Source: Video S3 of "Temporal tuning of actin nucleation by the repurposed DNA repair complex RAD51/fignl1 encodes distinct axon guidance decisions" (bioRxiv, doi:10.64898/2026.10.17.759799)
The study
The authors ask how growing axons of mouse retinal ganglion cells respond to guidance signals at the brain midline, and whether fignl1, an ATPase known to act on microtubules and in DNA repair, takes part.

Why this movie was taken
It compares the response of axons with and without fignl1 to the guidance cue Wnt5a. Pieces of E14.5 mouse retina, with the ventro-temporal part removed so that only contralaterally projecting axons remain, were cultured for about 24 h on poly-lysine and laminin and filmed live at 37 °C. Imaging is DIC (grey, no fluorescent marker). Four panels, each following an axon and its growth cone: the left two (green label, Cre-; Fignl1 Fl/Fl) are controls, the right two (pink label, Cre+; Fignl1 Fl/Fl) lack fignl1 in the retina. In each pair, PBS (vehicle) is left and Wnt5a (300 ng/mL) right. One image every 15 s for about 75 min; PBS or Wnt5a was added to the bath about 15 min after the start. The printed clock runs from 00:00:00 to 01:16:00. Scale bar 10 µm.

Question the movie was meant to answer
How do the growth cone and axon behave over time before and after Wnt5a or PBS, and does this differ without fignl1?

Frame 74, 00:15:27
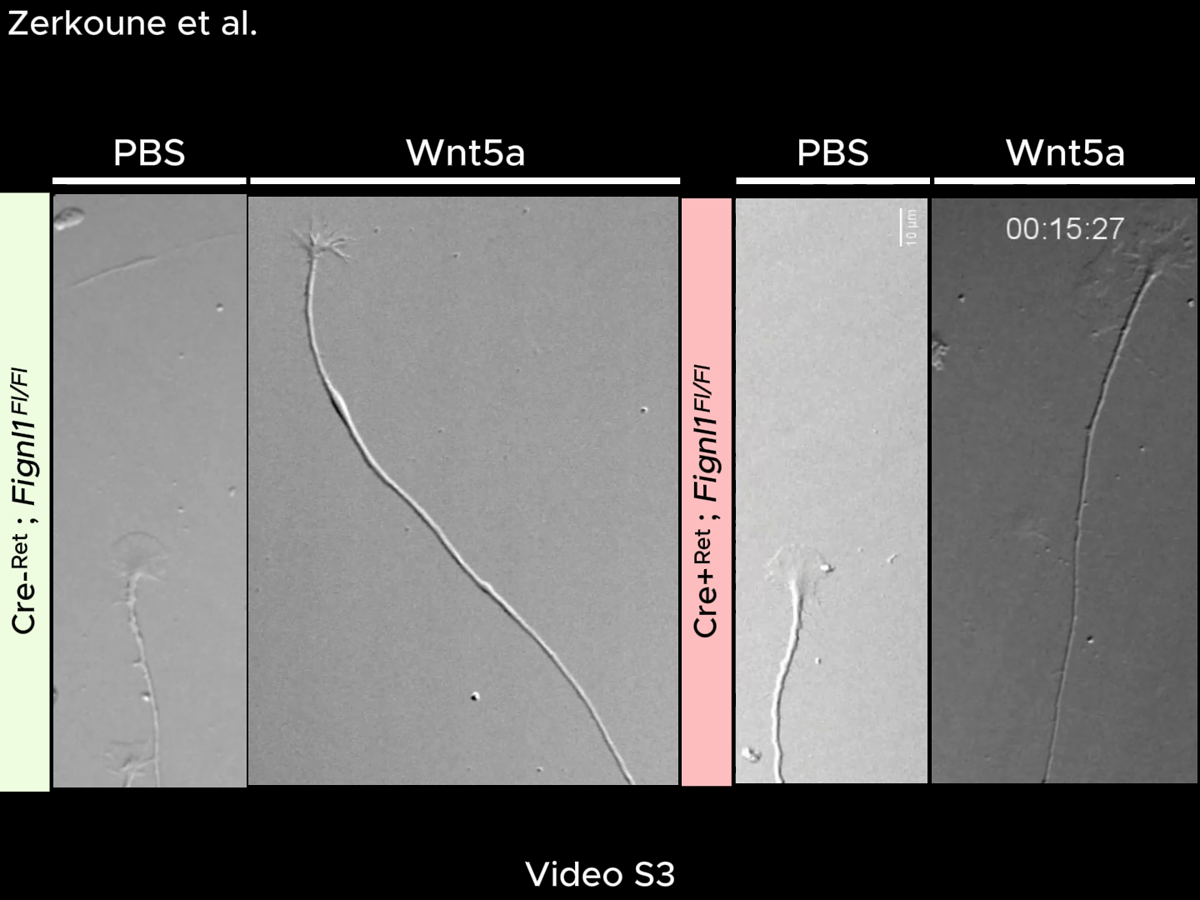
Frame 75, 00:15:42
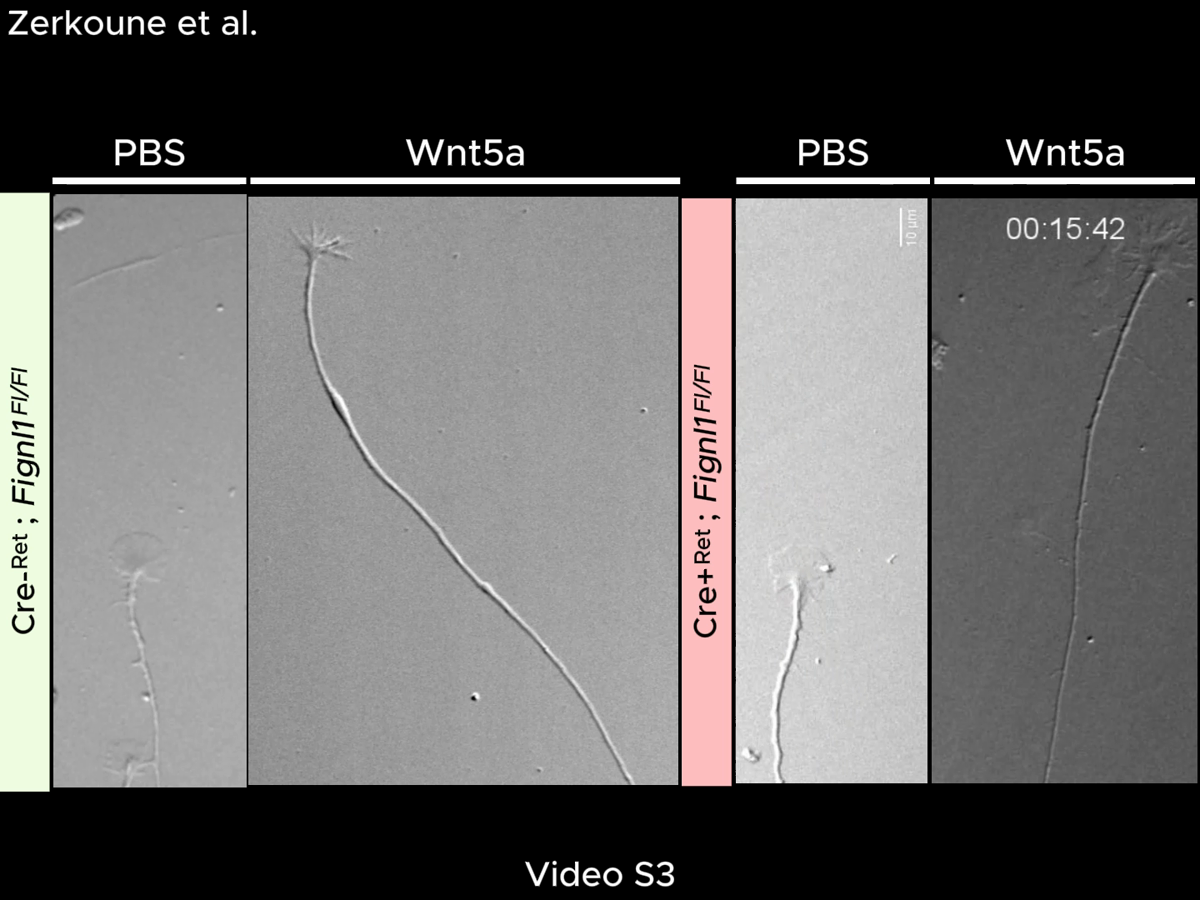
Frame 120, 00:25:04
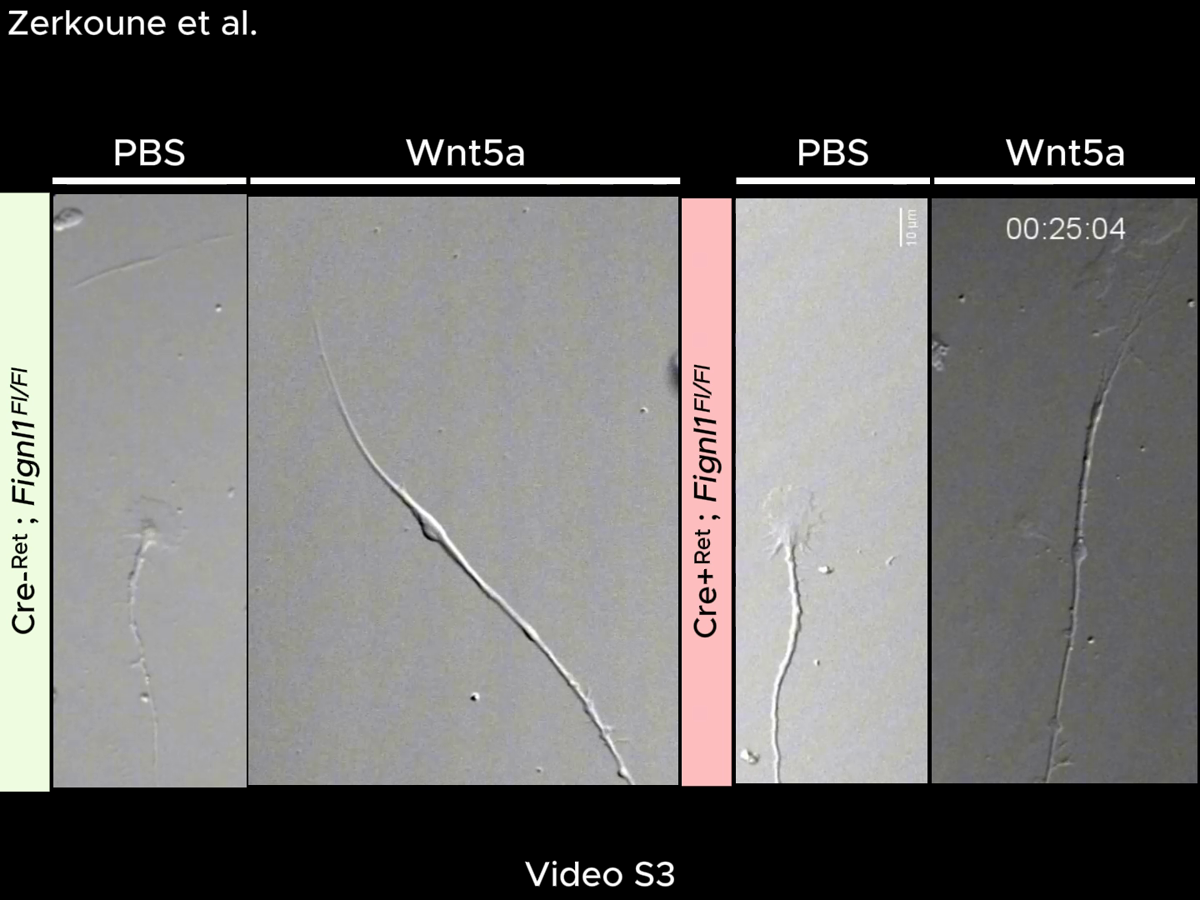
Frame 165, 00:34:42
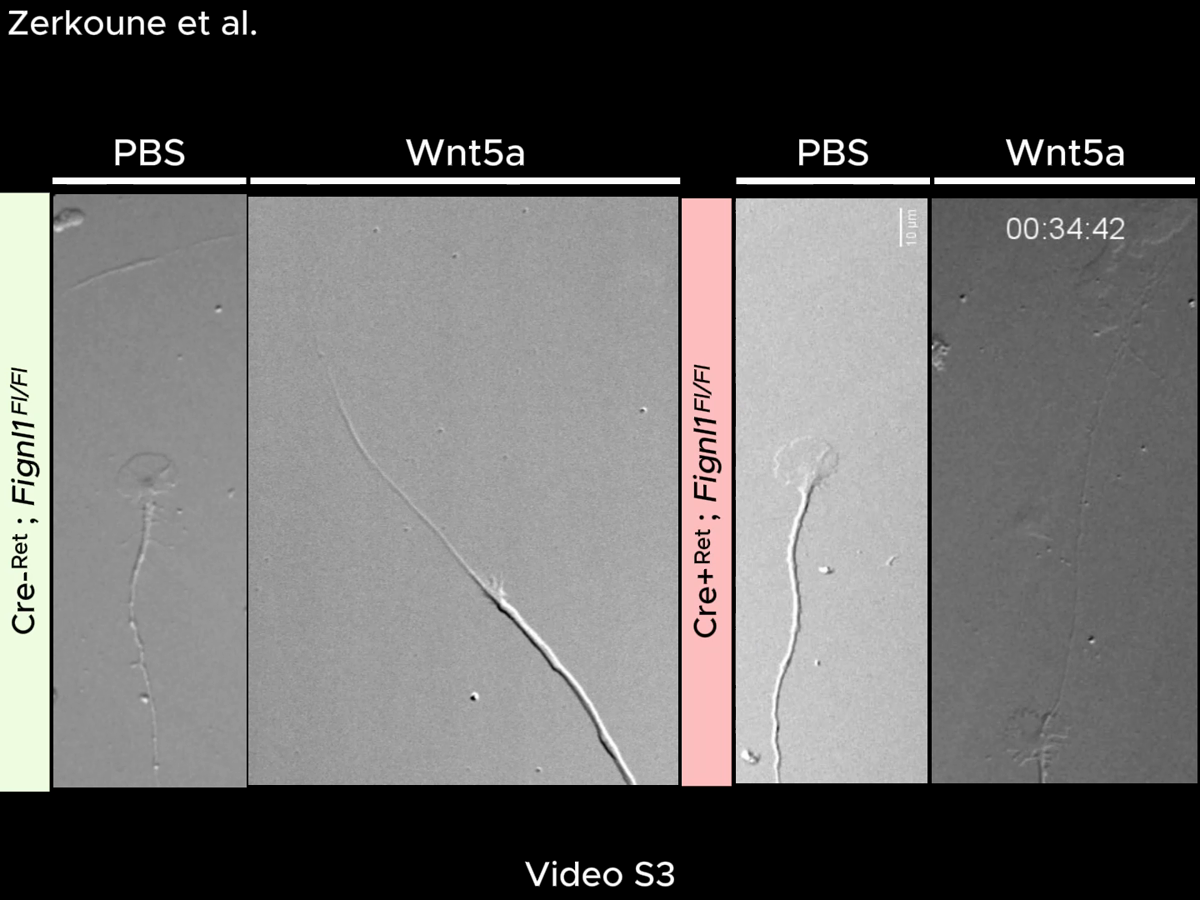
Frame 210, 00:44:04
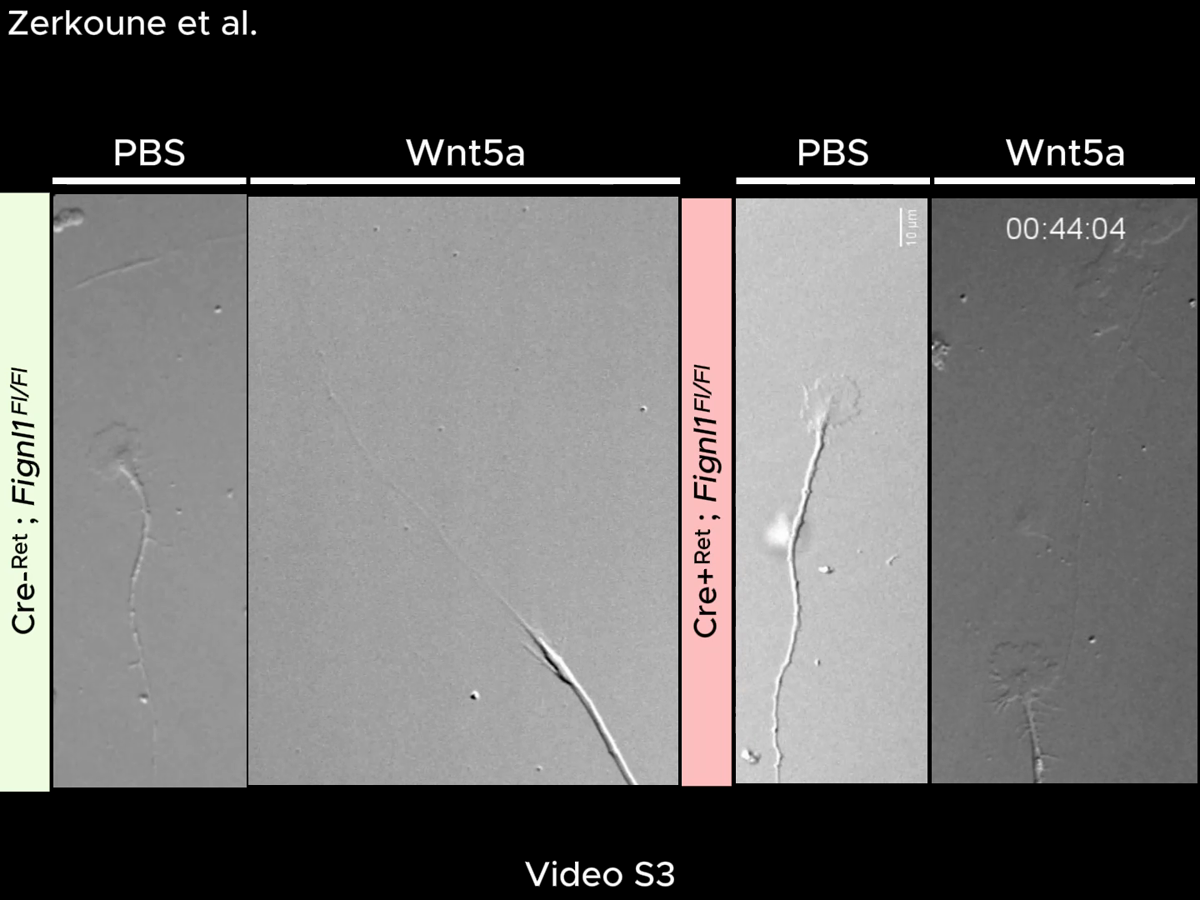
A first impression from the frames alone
Losing fignl1 separates the start of the Wnt5a response from its duration: the axon retracts as far or nearly so, but recovers much sooner. Frames: both Wnt5a cones lose their veil and collapse within minutes, and both shafts withdraw well over 100 µm while both PBS axons keep growing. The mutant rebuilds a cone from about 32 min and then advances steadily. The control stalls near 34-41 min, retracts again, and only opens a new fan at about 56-58 min, with little net regrowth by the end. The mutant also retracts faster at its peak, so early recovery is not simply a weaker response. Inference: fignl1 may be dispensable for sensing the cue and for contraction, but may delay the switch back to growth, for example by keeping microtubules out of the neck or limiting actin rebuilding. There is one axon per condition, and the control may be a bundle.

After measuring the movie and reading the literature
Axons lacking fignl1 recover sooner from Wnt5a
In this movie the one nerve fibre without fignl1 collapsed and pulled back from Wnt5a like the one normal fibre but rebuilt its tip and regrew sooner, which is the conclusion the paper already reports from many fibres; its equally long and faster withdrawal is not typical of its genotype.

This movie holds one control and one fignl1-deficient axon in Wnt5a, so it can illustrate a difference but not establish one. Both lose their growth cones within minutes and withdraw along a thin strand, while both PBS axons keep growing. With repeated frames removed, the control withdraws in two steps: it retreats until about 36 min, stalls to about 42 min, retreats again to roughly 140-150 µm and regains only 10-18 µm. The mutant withdraws at least 120 µm in one sweep at about twice the peak speed, sprouts at about 31 min, has a veil some two minutes later and then grows along a new path.

One detail needs correcting. The control is not quiet while it stalls. A measure that follows the retracting front finds weak bursts of protrusion at 34-36 and 39-42 min, falling to almost nothing between and followed by further retraction; the mutant's signal is several times larger and stays. The control in Video S5 also shows brief filopodia before a later recovery. Fignl1 might govern whether new protrusions last. This rests on two controls and one mutant, the control bursts are weaker as well as shorter, and my preset onset test failed for the control. Temporary recovery of collapsed cones is known in a neuronal cell line. It is only a lead.

The main finding is the paper's own. Its text and the title of Video S3 call it premature desensitisation. Figure 4 shows these two axons and plots 42 control and 36 mutant collapsing axons: normal onset, earlier rebuilding, earlier regrowth. It also shows where the movie misleads: mutants retract a shorter distance on average, and no faster. The mutant filmed here is at or beyond the top of its genotype's plotted range.

The best explanation is the authors': without fignl1 the brake on actin nucleation is not held. The cause is not seen here, because DIC shows neither actin nor microtubules. Untreated mutant cones already have more microtubule invasion, so microtubules remain a serious rival. Whether sensing is normal is also unsettled: nearly all mutants collapse live (36/38 against 42/51, p=0.11), yet fixed mutant cultures at 10 min show no clear collapse, and fignl1 re-expression restores it. Rescue of recovery timing was not found. A relative, fidgetin-like 2, also weakens responses to inhibitory cues when lost. Low novelty: already reported and better quantified by the source.

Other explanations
Estimates are not mutually exclusive.
1. Axon-to-axon variation or choice of example: applies fully to the movie; distributions in Fig 4L-M overlap, but group differences are significant (p<0.05, p<0.01). About 15% for the group effect (axons pooled, not nested by embryo).
2. Weaker response in general: for it, fixed assays (Figs 4N-P, 5K, 6H) and shorter mean retraction; against it, live collapse is as fast, in about 36/38 mutant and 42/51 control axons (counts from the caption, Fisher p=0.11). Unresolved; about 25%.
3. Microtubules: mutant cones have more and deeper microtubules in the P-domain before any cue (Fig 3H-J), which could speed rebuilding; the paper says Wnt5a/PKC suppresses fignl1's microtubule activity. Untested during recovery; about 25%.
4. Generally unstable mutant cones: under PBS about 30% of mutants against 10% of controls collapse, rebuild or regrow (read from Fig 4F, reported ns). About 15%.
5. Control is a bundle: its shaft splits into strands at frames 196-214; Methods say single axons. About 25% for this axon; cannot explain group data.
6. Floating cell on the control axon: lands at about 45-47 min, after recovery had already diverged. About 10%.
7. Unequal Wnt5a delivery by manual pipetting: not excluded, about 10%.

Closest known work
Nearest: the source preprint 10.64898/2026.10.17.759799 (opened): same result, same axons, larger sample; nothing of the main claim is left as new. PMC8262307 (passages opened): loss of the relative fidgetin-like 2 raises crossing of aggrecan stripes and removes the increase in Sema3A collapse; same family and direction, but the response itself is weaker and recovery timing is not reported in those passages. PMC3705140 (passages opened): in NG108-15 cells, 14 of 25 collapses led to retraction and 11 of 25 were transient; some re-formed filopodia and a small lamella, partially or temporarily, initially without microtubules. Short-lived recovery of a collapsed cone is thus known; no Wnt5a or fignl1 there. PMC5517148 (abstract opening only): adaptation of retinal cones to ephrin-A. PMC7873885 (abstract opening only): zebrafish fignl1 nulls without clear defects. PMC3682638 (seen only as a citation; not openable): desensitisation and resensitisation in retinal cones.

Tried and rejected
Low front thresholds locked onto the control's retraction fibre and gave a false speed peak at 36 min; replaced by shaft-level thresholds. The path-based front is meaningless once the mutant leaves its old track, so its regrowth was read by eye. The first flank measure largely missed thin control filopodia and was replaced by a front-following one, whose preset onset test failed for the control because of a floating cell. The control flank peak at 46-52 min is another floating cell. The mutant collapse box was unusable. The contrast jump at frame 72 is in both mutant panels, PBS included, so it is display or focus. 'Fewer mutants collapse live' was not supported.

